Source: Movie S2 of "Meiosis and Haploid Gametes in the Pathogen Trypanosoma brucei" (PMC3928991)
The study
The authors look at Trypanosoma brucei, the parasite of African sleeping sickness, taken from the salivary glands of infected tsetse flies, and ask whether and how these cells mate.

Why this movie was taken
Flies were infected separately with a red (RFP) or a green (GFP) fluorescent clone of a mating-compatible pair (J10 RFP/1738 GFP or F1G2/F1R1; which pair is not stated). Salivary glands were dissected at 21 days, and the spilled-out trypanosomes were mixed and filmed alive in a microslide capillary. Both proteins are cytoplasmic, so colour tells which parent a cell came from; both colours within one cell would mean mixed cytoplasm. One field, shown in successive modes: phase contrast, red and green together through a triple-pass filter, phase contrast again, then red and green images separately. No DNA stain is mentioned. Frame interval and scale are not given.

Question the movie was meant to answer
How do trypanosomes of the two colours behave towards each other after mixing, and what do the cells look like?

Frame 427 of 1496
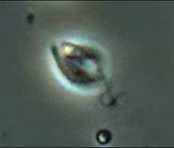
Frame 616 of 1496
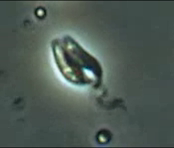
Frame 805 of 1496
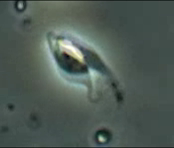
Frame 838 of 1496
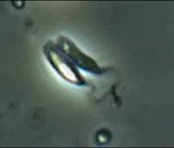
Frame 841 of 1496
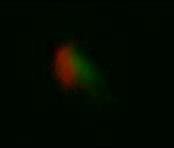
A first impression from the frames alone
The flagella are held together distally while their bases and the anterior bodies stay apart. Seen: in repeated open-V views (notes: 484, 532, 652, 676, 784; sheets: 641, 683, 726, 769, 838), thin processes leave two separate anterior tips and run to one dark strand or tangle. Notes report two strands joining into one strand that waves as a unit (1009, 1204-1246). The link returns after many rolls, so chance crossing in one view explains it poorly. Known: intertwined flagella are described for gland gamete pairs. Inference: the hold lies on the outer flagella, so adhesion could start at or near the flagellar tips before the bodies fuse. Winding, adhesion and flagellar membrane fusion look alike here.

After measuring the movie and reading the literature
Mating trypanosomes hold together by intertwined flagella
In one filmed red-green pair of trypanosomes the free flagella often run into a shared strand or tangle; the authors already describe this as intertwined flagella, and because the red cell appears to be dividing with two flagella of its own, the film cannot show whose flagella join, where joining starts, or what holds them.

What could not be tested comes first. To show that two gametes are joined at the outer flagella one must know which cell owns each arm, whether the arms touch in depth, and where contact began. The flagella are nearly invisible in the colour frames, there is one focal plane, and the pair is already joined when the film opens. Cause and mechanism are therefore untested.

What is seen, in one pair, is a recurrent shared strand or tangle ahead of two rolling bodies. Of the ten open-V frames that the reader named, or their stored neighbours, five let both arms be followed to it; in five the junction is not resolved. In 12 selected frames from 1180 to 1246, one strand lies beyond a steady node in all 12 and two arms lead into it in nine. These are counts by eye; automatic skeleton, hole and darkness tests gave no support.

Several things go against the reading. Thin ends project beyond the knot at 10, 418 and 427, and strands point different ways at 295-298, so the tips are not what is held. Some left processes hook back towards the other cell. The gap between the arms sometimes closes. The authors' legend says the red cell appears to be dividing, with two flagella and a furrow. One red-only frame, 877, shows two lobes, though 880 does not and the silhouette's solidity does not set it apart. Green lies behind red at 883-913, so the two arms at 1204-1246 may both be red. The V at 838 is probably red against green.

The best account is already in print: gametes intertwine their long flagella and draw their bodies close (text and Movie S2 legend). Figure 2A shows red and green flagella running together and ending in separate tips. The same group reports it again. Movie S3, the only other film with a pair, repeats flagellar coupling but nearer the bodies, so an outer-only hold repeats in 0 of 1.

Adhesion or membrane fusion remains possible. Fusion is shown in cultured procyclic cells and was not detected in glands, where infections were few. Flagella adhering before bodies fuse is known in Chlamydomonas, a parallel the source paper draws.

What is left as new is only the position of the shared strand in one pair, with uncertain ownership. Separate flagellar labels for the two parents, filmed from first contact, would decide it.

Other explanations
1. Lateral adhesion or flagellar membrane fusion between red and green cells: about 15%. For: EM shows partial or full flagellar membrane fusion in cultured procyclic T. brucei; one strand beyond a steady node in 12 of 12 frames. Against: such fusion passes cytosolic protein across fast, whereas red-only and green-only frames still show differently placed bodies (877-886). Protein exchange was not measured; adhesion without fusion is not excluded.
2. The two arms are the red cell's own old and new flagella in some views: about 40% for 1009 and 1204-1246; this overlaps with the best explanation, so the figures do not add to 100. For: legend, two red lobes at 877, green behind red at 883-913; in procyclic cells a flagella connector ties the new flagellum tip to the old one (search abstracts only). Against: the two lobes are seen in one red-only frame and not at 880, and the V at 838 is probably red against green. A connector in gland gamete-like cells was not looked up.
3. Chance crossing in projection as the sole cause: about 5%. For: single focal plane; 5 of 10 named views do not resolve the junction. Against: the strand recurs and the pair stays together.
4. Adhesion starting at the flagellar tips: about 3%. For: nothing in the film. Against: thin ends beyond the knot, S3 geometry, no first contact filmed.
5. Debris gluing the flagella: about 5%. For: compact dark knot at 838 and 1045. Against: a smooth strand at 1204-1246.

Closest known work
Nearest: PMC3928991 (source, opened): same film and phenomenon. Left over: only the position of the shared strand along the flagella, in one pair.
PMC3936861 (opened, passages): gland gametes pair by intertwining long flagella with bodies close, between and within clones; no position along the flagellum in the passages read. Its own movie was not viewed.
PMC6320599 (opened, passages): review, same description.
PMC4870996 (opened, passages): cultured procyclic cells fuse flagellar membranes partly or fully; different stage, with protein exchange.
PMC11796343 (opened, passages): flagellar fusion in tsetse midgut and proventriculus; not detected in salivary glands, where infections were very low.
PMC8777248 (opened, passages): Chlamydomonas gametes adhere by cilia, then fuse at mating structures; same proposed order in an alga.
PMC8113336 (opened, passages): gametes and HAP2; no flagellar hold in passages read.
PMC4955137 (opened, no match for the flagella terms).
PMC1857822 and PMC3860315 (search abstracts only): flagella connector within one dividing procyclic cell.

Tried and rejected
Skeleton endpoints and enclosed holes, 1102-1246: disturbed by halo and body edge; hole sizes were only 0-7 px in the printed frames, so this automatic test did not confirm the loop seen by eye. Integrated darkness to tell one flagellum from two: halo contaminates the arms, no single-flagellum control in the same film, and the distal strand was not darker than the arms; uninformative, and no support for two flagella in the strand. Solidity of the red silhouette: 0.82-0.97 over all frames, 0.88-0.93 at 877, so it does not single out 877 and does not support a cleft by number; the two lobes there are judged by eye. Flagellar colour: too weak. Searches on Chlamydomonas and Leishmania found no trypanosome tip-adhesion paper; a direct search for trypanosome flagellar tip contact found none either.

